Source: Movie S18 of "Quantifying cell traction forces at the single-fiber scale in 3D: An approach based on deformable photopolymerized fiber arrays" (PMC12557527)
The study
The authors print suspended, deformable, fibronectin-coated hydrogel fibers, image cells on them, and compute forces from fiber bending with a mechanical model, without needing a stress-free reference image.

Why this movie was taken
It is the computed analysis of Movie S17, a lattice light-sheet recording of one murine dendritic cell expressing Lifeact-GFP (F-actin label) on two orthogonal layers of soft fibers (exposure 600 µs, stiffness 3.5 nN/µm, length 80 µm). The images are reconstructions, not raw fluorescence. Left half: deflection map (0 to 2.25 µm). Right half: force density map (0 to 2.1 nN/µm). In both, dark purple is low and white high. Each has a maximum projection (apparently the small outer grid), a top view and, below, a side view. The cell is orange (yellower in the far-right view). Bottom: contractility (summed force, nN) against time, total 20 min. No scale bar; lateral fiber spacing is 10 µm. Forces along the fiber axis are not measured.

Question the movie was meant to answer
Where and how much does a dendritic cell deflect the fibers, and how do its computed forces behave over time?

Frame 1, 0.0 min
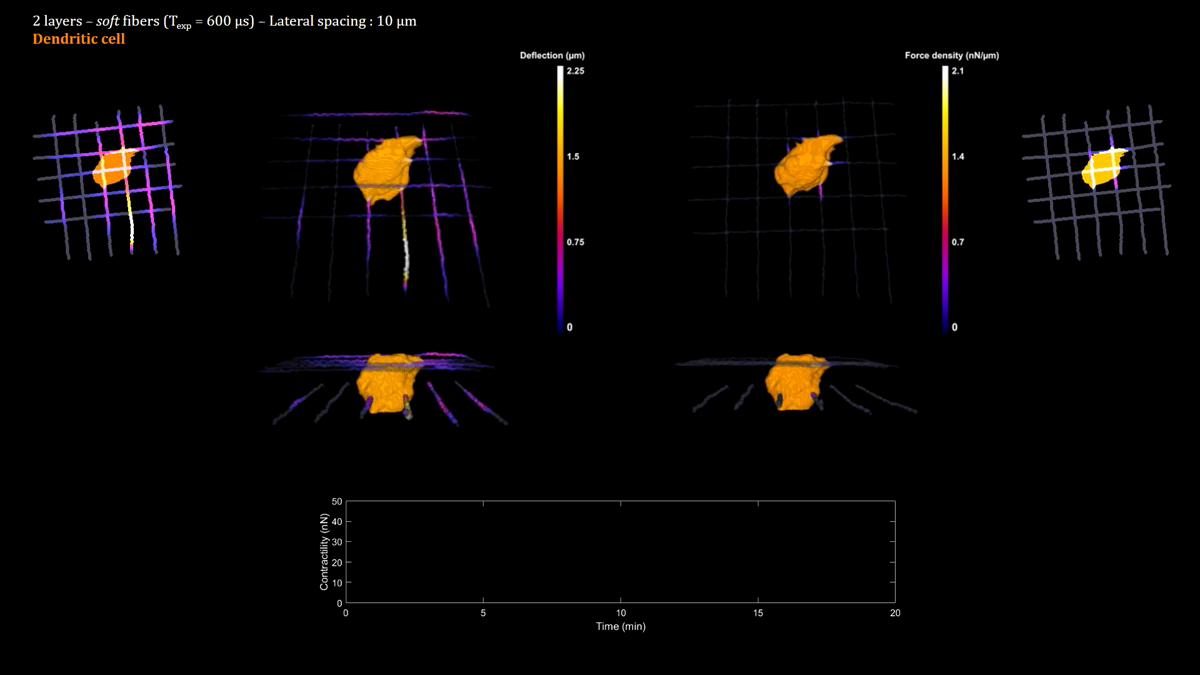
The system is a single dendritic cell, a migratory immune cell, suspended among soft fibronectin-coated fibers that act as force gauges. In other work, dendritic cells move in an amoeboid way: actin polymerization drives protrusions, myosin II contracts the cortex, and integrins can couple that contraction to fibronectin, though these cells switch to another mode when integrin adhesion is lost (PMC10232366). Here any sideways pull or push bends a fiber, and the model converts the bend into force; pulling along a fiber goes unseen, so the computed total is probably a lower bound.

The cell already spans both layers, with its body reaching from the upper fibers to two lower ones, which enter its base in the side view. It is polarized, extending a tapered protrusion along an upper fiber, possibly a leading edge, though one frame cannot give direction. It is loading the array from the start: force density is confined to fibers within and just beside the cell, with a bright spot on one flank. Deflection spreads much farther. On one held lower fiber it saturates the scale near 2 µm far from the cell, toward the anchored end, whereas a pull at the cell should bend a beam most near the cell; much of that reading is probably a tracing or rest-shape error, as may be the weak deflection on untouched fibers. The contractility trace is still empty.

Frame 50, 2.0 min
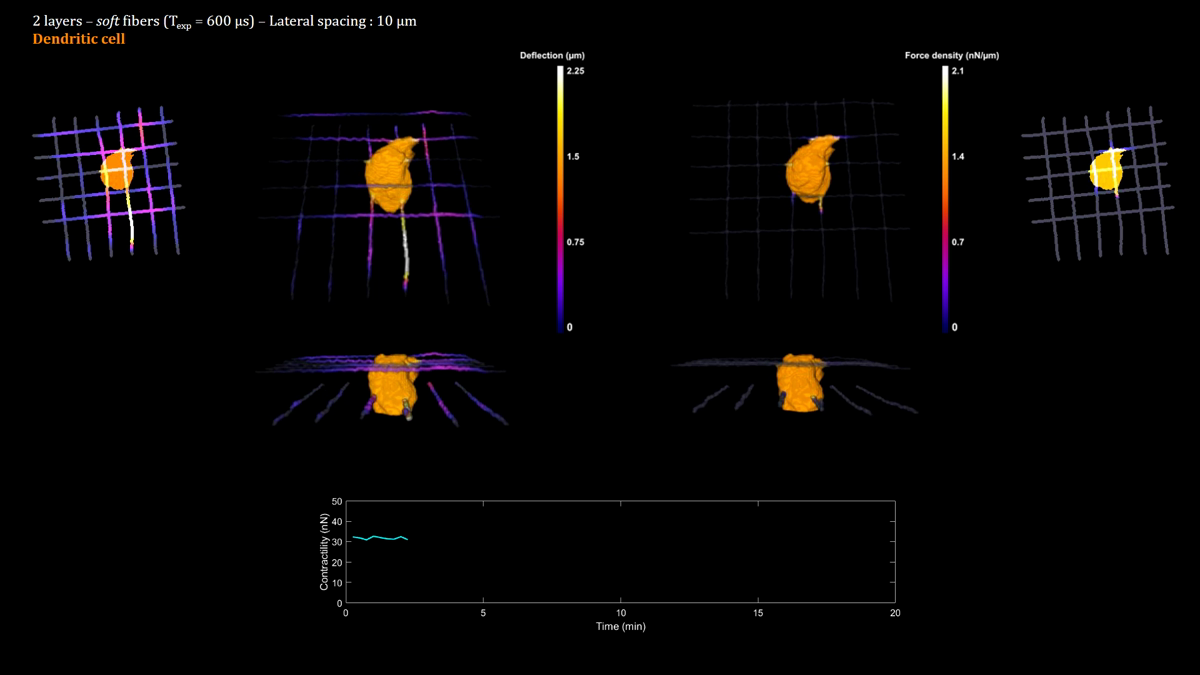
The cell is remodelling its shape while holding an almost constant load on the array. Its body swings round from an oblique posture to lie more nearly along the lower fibers: the flank opposite the protrusion draws in, while the rounded end pushes a little farther along those fibers. The tapered protrusion stays on the same upper fiber and does not advance, so it looks more like an anchor than the leading edge I suggested, at least so far. The cell still bridges both layers.

Computed contractility stays around 31–33 nN, with ripples too small to count as separate contractions. The most loaded lower fiber stays strongly bent, and high force density now shows at the protrusion and where that fiber leaves the cell's rounded end. Probably actomyosin tension is sustained through a few persistent contacts while the cortex between them reshapes, with load shifting among contacts. Lifeact intensity is not shown, so actin reorganization remains an inference.

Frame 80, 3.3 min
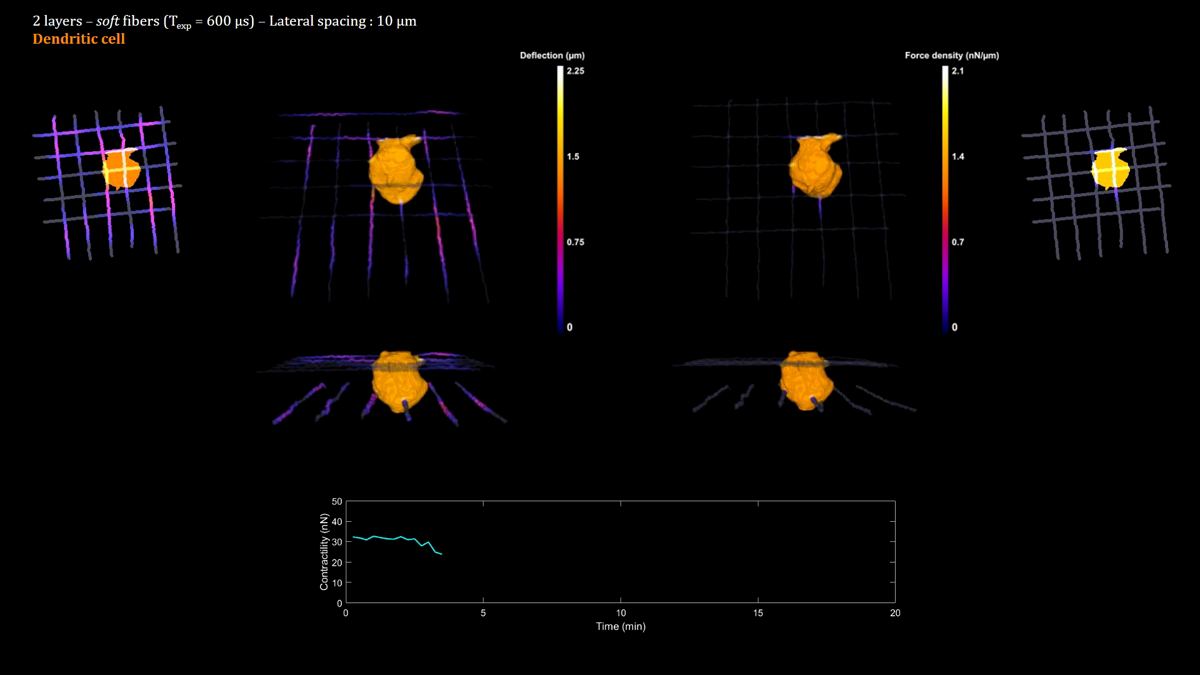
The cell is partly unloading the array, the first change in force larger than the earlier ripples. Contractility holds near 31 nN until about 2.5 min, then falls unevenly to about 24 nN. Force density fades where the central lower fiber leaves the rounded end, but stays high where the protrusion grips its upper fiber, so the upper contact persists while lower traction weakens.

The body rounds up and bulges toward the protrusion's side, leaving a notch beneath a sharper, beak-like tip, and its base tapers in the side view. As it shifts, it drags the other lower fiber it holds: this fiber, now at the flank opposite the protrusion, reads more deflected by 3.0 min, and the raw recording shows it bent toward the cell by roughly 1.4 µm relative to the start. One hold is thus stretched while the total falls. Probably other lower adhesions are slipping or detaching, letting cortical tension round the cell; lower myosin activity, or pull redirected along the fibers, could also reduce the computed force.

The central fiber's far deflection drops, recovers and drops again while distant fibers change too, without matching contractility, which again suggests a shifting trace or reference shape.

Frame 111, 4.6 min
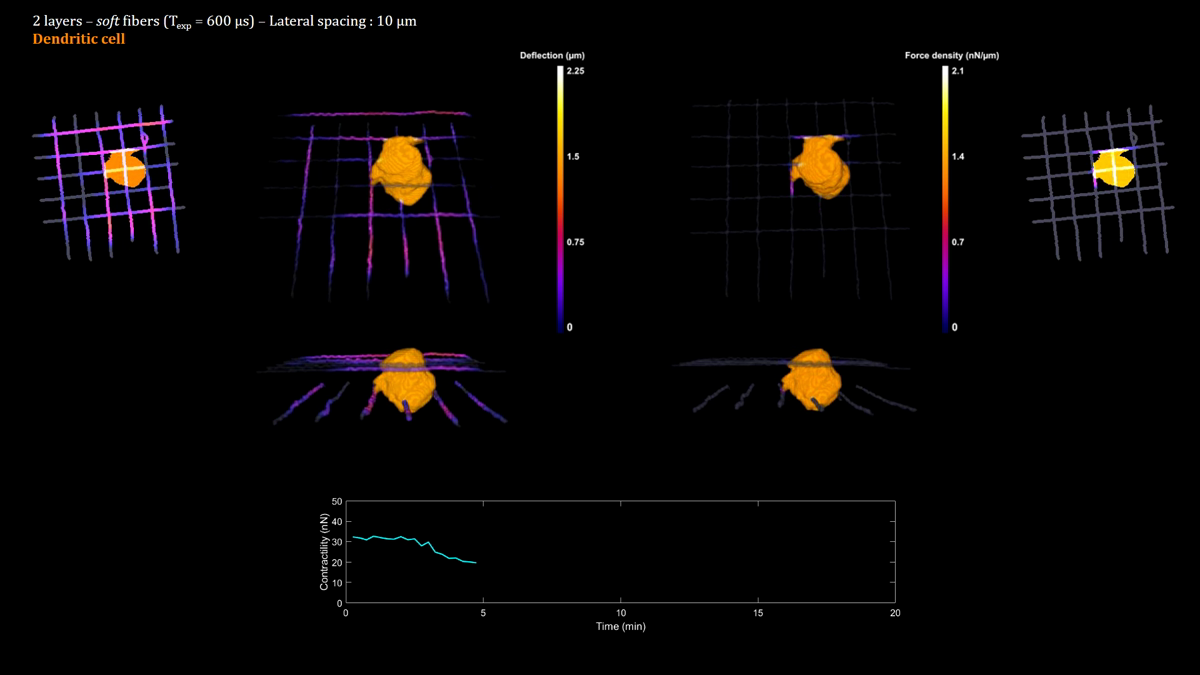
The cell keeps unloading the array, but more slowly: contractility slips from about 24 to 20 nN and is nearly flat by the end, about 12 nN below its early plateau. It is not letting go, since it still spans both layers.

The protrusion now gives way. It stays beak-like for most of the interval, then shortens to a blunt stub as the body bulges toward the same side. Force density remains on its upper fiber, even just beyond the stub, so the contact outlasts the reconstructed protrusion; the raw recording shows a thin process still lying along that fiber. At the opposite flank, the cell is sliding off a lower fiber it has held since the start. Intermittent force density remains there and a small late bulge still meets the fiber, while in the raw recording its bend toward the cell eases. Probably cortical tension is rounding the cell while fewer or weaker adhesions transmit it; reduced myosin activity would look similar.

The central lower fiber's deflection jumps to near maximum, then drops back without a contractility pulse, so I read it as a fiber-tracing error.

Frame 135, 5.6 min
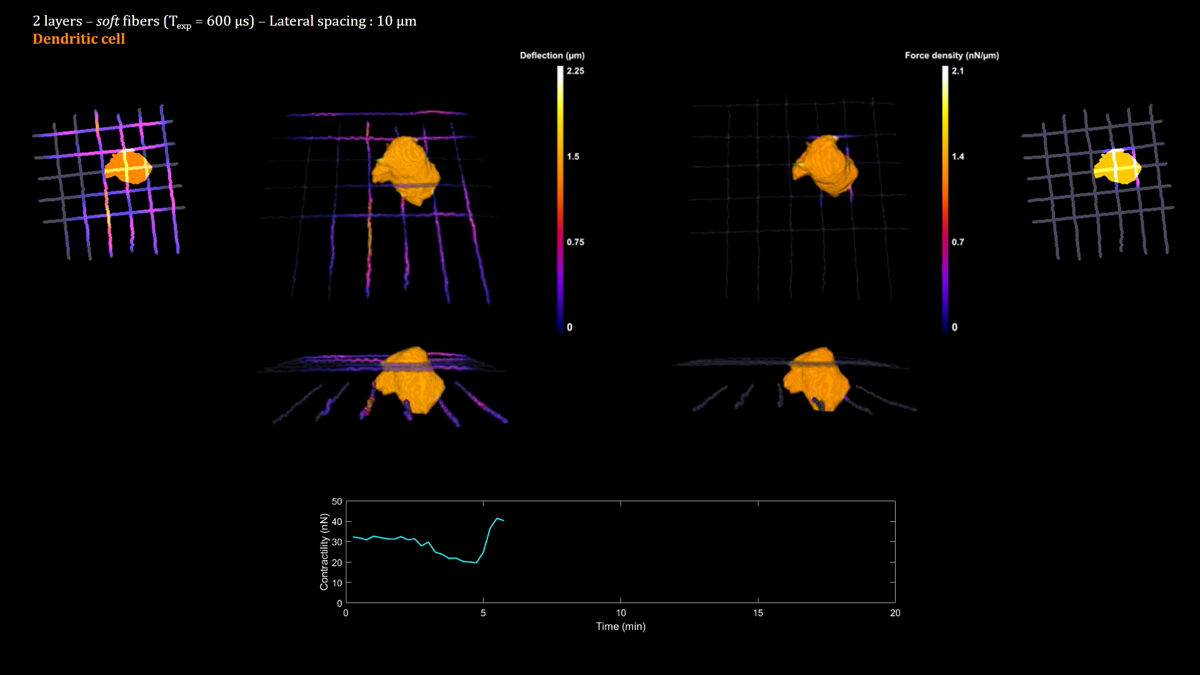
The cell reverses its unloading and loads the array harder than at any earlier point: contractility doubles from about 20 to 41 nN between roughly 4.7 and 5.5 min, then levels near 40 nN.

The load rises as the cell widens. The flank opposite the old protrusion pushes a lobe back onto the lower fiber it had been sliding off. The lobe briefly sends out a pointed tip with force density beside it, then withdraws the tip but stays angular. On the other flank, the old stub is absorbed and the cell meets a lower fiber it had not held before, which gains force density beside it. The cell is probably forming contacts on both flanks and contracting between them, across three lower fibers; greater myosin activity, or pull turning across the fibers, could also contribute.

The sustained rise looks more like real loading than a one-frame error. However, peak deflection jumps from one lower fiber to its neighbour, and one fiber trace is transiently looped, so the exact size of the rise is uncertain.

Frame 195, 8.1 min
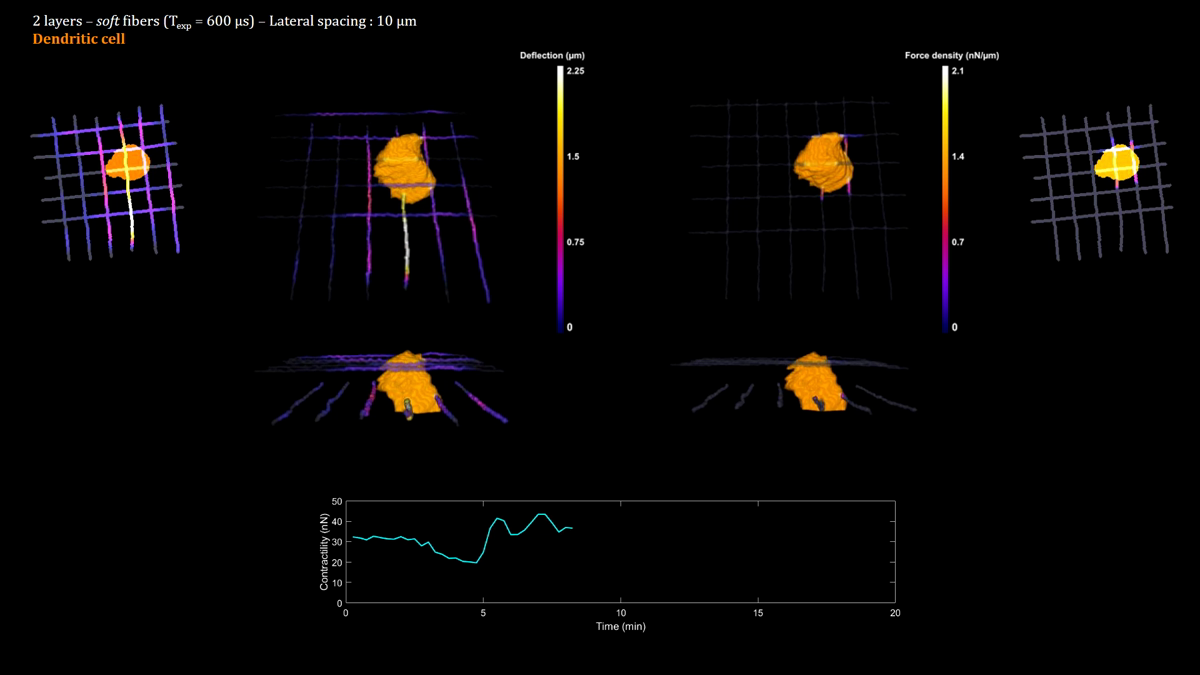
The cell stays strongly loaded but now pulls in slow swings rather than at a steady level: contractility dips from about 41 to 34 nN, climbs to about 43 near 7 min, falls to about 35, and ends near 37.

The lobe opposite the old protrusion touches its lower fiber, with force density there, already at 6.1–6.3 min, when force is lowest. It then narrows into a thin process that touches again near the 7 min peak and lets go by about 7.4 min as force falls. Because the same contact accompanies both a dip and a peak, the tip probably does not set the swings; pulsed cortical myosin activity, or changing pull elsewhere, could. The steadier hold is on the other flank, where force density lies along the newly gained lower fiber almost throughout, and the raw recording shows that fiber bent toward the cell by about 0.5–0.7 µm from roughly 6.3 to 8.3 min. The cell ends compact, still bridging both layers.

Two lower fibers briefly reach near-maximal deflection along most of their length, even toward their anchored ends, then one does so again. The first jump coincides with the force peak, the second does not; both are probably tracing or reference errors, so the peak's exact height is uncertain.

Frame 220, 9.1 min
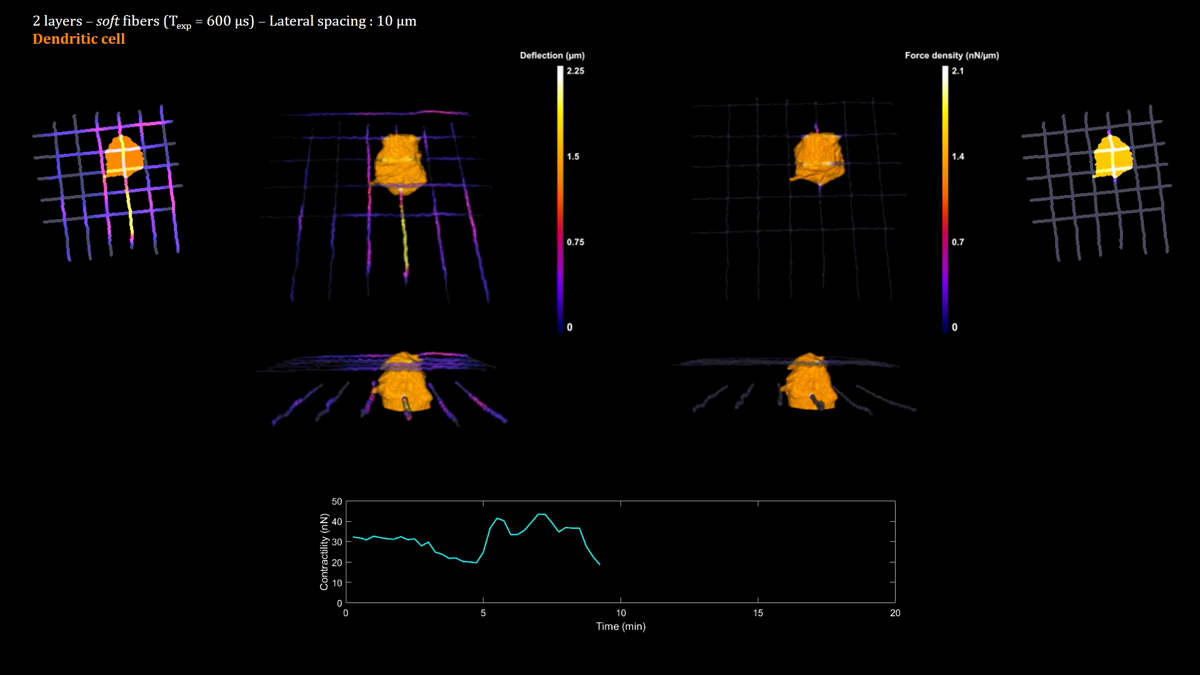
The cell loses its hold on the lower fiber at the old protrusion's side and gives back nearly all the force it had gained. Contractility stays near 37 nN until about 8.5 min, then falls to about 19 nN by the end, back at the trough before the rise and much faster than the first unloading.

Force density along that fiber is still clear at 8.8 min, after the fall has begun, and is gone by 9.0 min as the flank draws inward and the base narrows in the side view. In the raw recording the fiber's bend toward the cell also halves before it vanishes, over two 15 s time points. Tension probably weakened or bonds began slipping before the contact finally failed. The matching trough supports the idea that this flank contact carried much of the added load, although a drop in myosin activity could contribute.

The cell still bridges both layers and grips the central lower fiber, with force density emerging at its far end. It has just extended a small pointed process from the flank opposite the old protrusion, perhaps a new search for contact.

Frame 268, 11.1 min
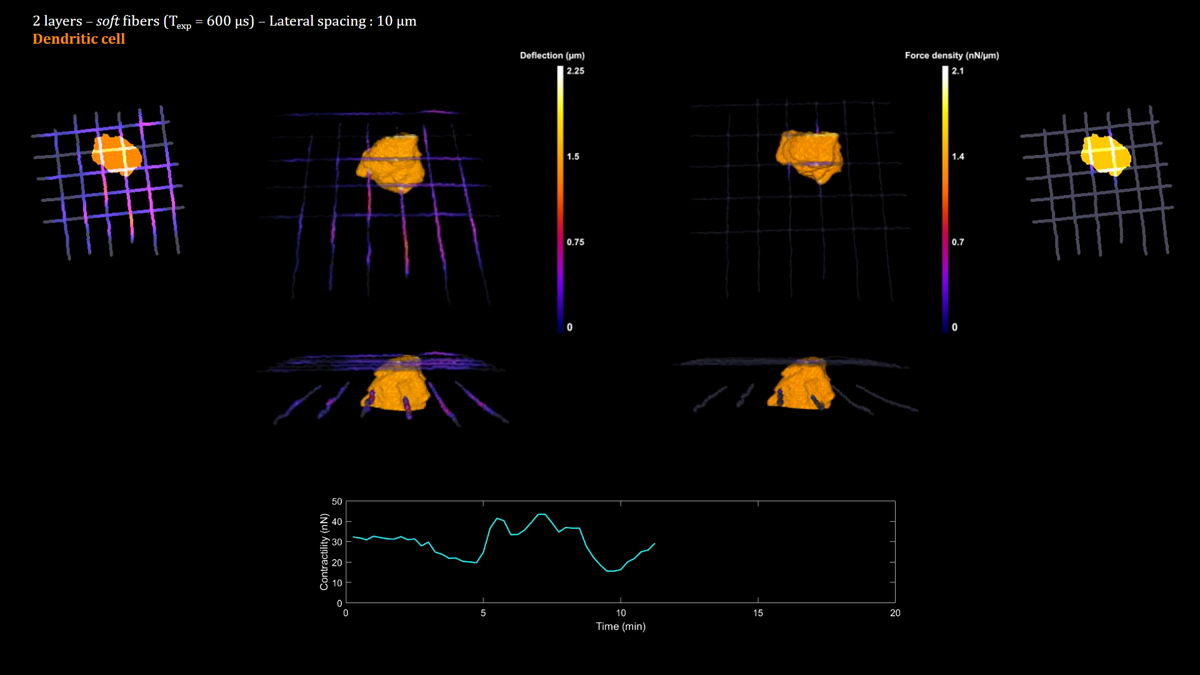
The cell sinks out of the upper layer and then rebuilds force on the lower one. Contractility reaches its lowest value so far, about 15 nN between roughly 9.5 and 9.8 min, when the body is narrowest and the pointed process has been almost drawn back. Between 10.1 and 10.6 min the dome that had stood above the upper fibers drops to their level, and these fibers now cross over the body. In the raw recording, the upper fiber gripped since the start, bent toward the cell by about 1 µm early on, straightens over the same minutes. Probably the upper adhesions are giving way and the cortex is pulling the body down, which may help explain the trough.

From about 10 min the flank opposite the old protrusion broadens back to the lower fiber it had held at the start, then pushes a lobe past it, so that two lower fibers enter the widened base in the side view. Contractility climbs to about 29 nN over this spreading, more gradually than in the first rise. Probably actin-driven spreading forms new adhesions and myosin then pulls between them, but wider coverage may also include more fiber length in the computed force. Little force density shows beyond the lobe, so its own pull is uncertain.

The central lower fiber's deflection repeatedly drops and returns as contractility climbs smoothly, again suggesting unstable tracing or reference.

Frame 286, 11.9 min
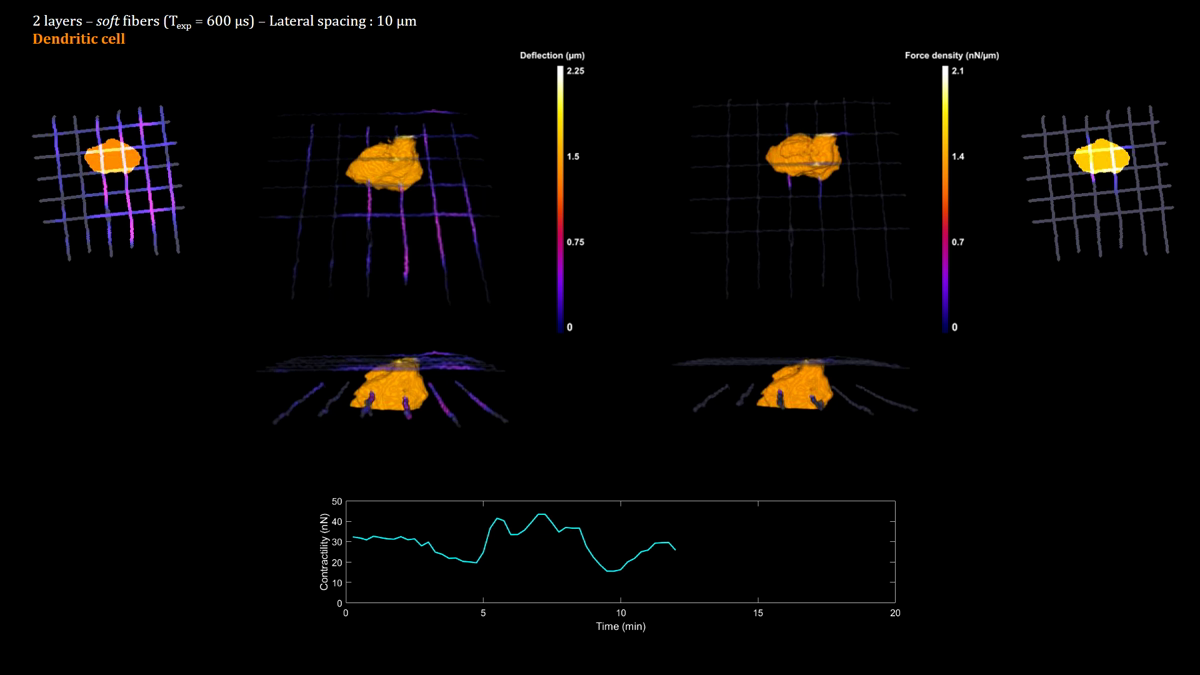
The cell keeps spreading on the flank opposite the old protrusion, but this no longer adds force: contractility levels near 30 nN, then slips to about 26 nN. The lobe lengthens past its lower fiber into the gap beyond, without clearly reaching the next fiber. Meanwhile the rounded end draws back along the central lower fiber, and a notch opens in the opposite edge, leaving the cell elongated across the lower fibers. Probably actin keeps pushing the lobe forward while the rear contracts or loosens, so mass shifts without a new hold. This weakens my link between span and force: spreading probably raises force only when it gains a fiber to pull against. The late dip is too small to call a release.

Both engaged lower fibers briefly read near-maximal deflection, one with a tangled trace, while contractility stays flat, so tracing errors are likely. The force density that appears at the rounded end with this jump is therefore doubtful. Afterward, weak force density remains where both fibers leave the cell, and stronger signal at an upper corner, which still reaches the upper layer although the rest of the body now lies beneath it.

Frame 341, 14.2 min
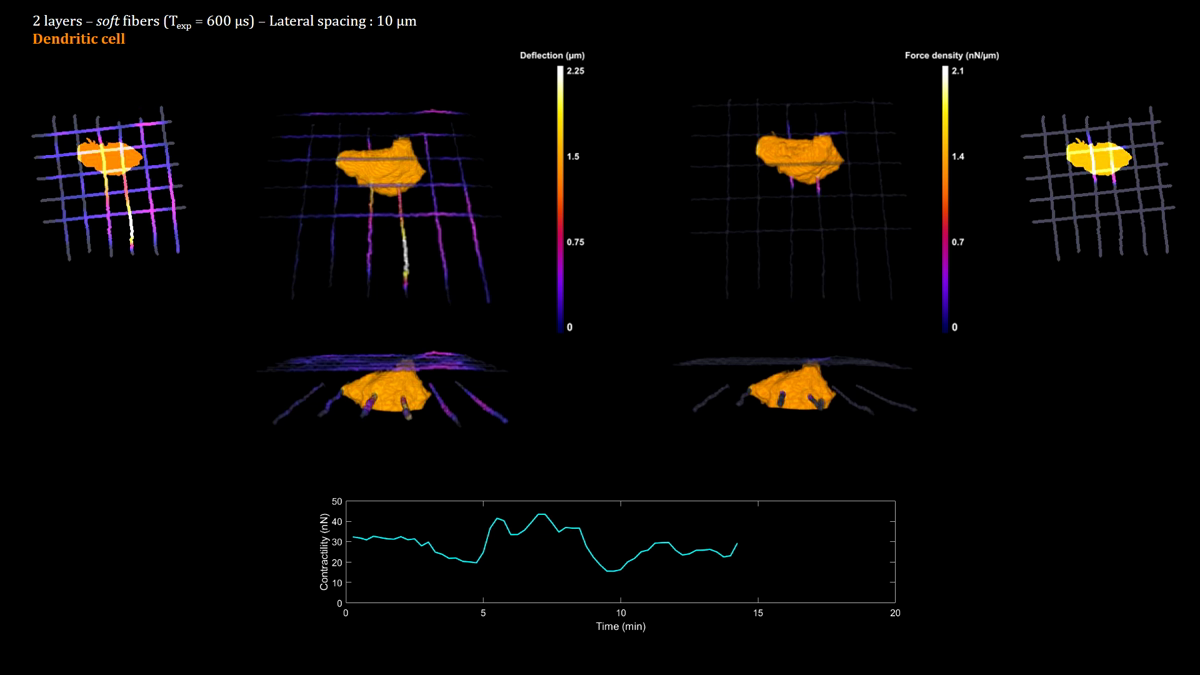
The cell holds a modest load while it gathers itself for another reach, and force picks up as that reach arrives. Contractility wavers between about 23 and 26 nN until roughly 13.9 min, then climbs quickly to about 29 nN. The lobe on the flank opposite the old protrusion first shortens, regrows as a tapered point by 13.0–13.4 min, then thickens and lengthens until its tip meets the next lower fiber in the side view. The upper corner keeps its beak-like hold.

Probably actin polymerization drives the lobe across the gap and a new adhesion begins to take tension, fitting my idea that spreading adds force only when it gains a fiber. But no clear force density shows at the tip. It is clearest where the two already engaged fibers leave the cell, so stronger contraction on the old holds could explain the rise equally well.

The central lower fiber mostly reads near maximal from 13.0 min despite modest contractility, then drops to a weak reading just as force begins to climb, at about 13.9 min, and jumps back. Its absolute deflection remains doubtful.

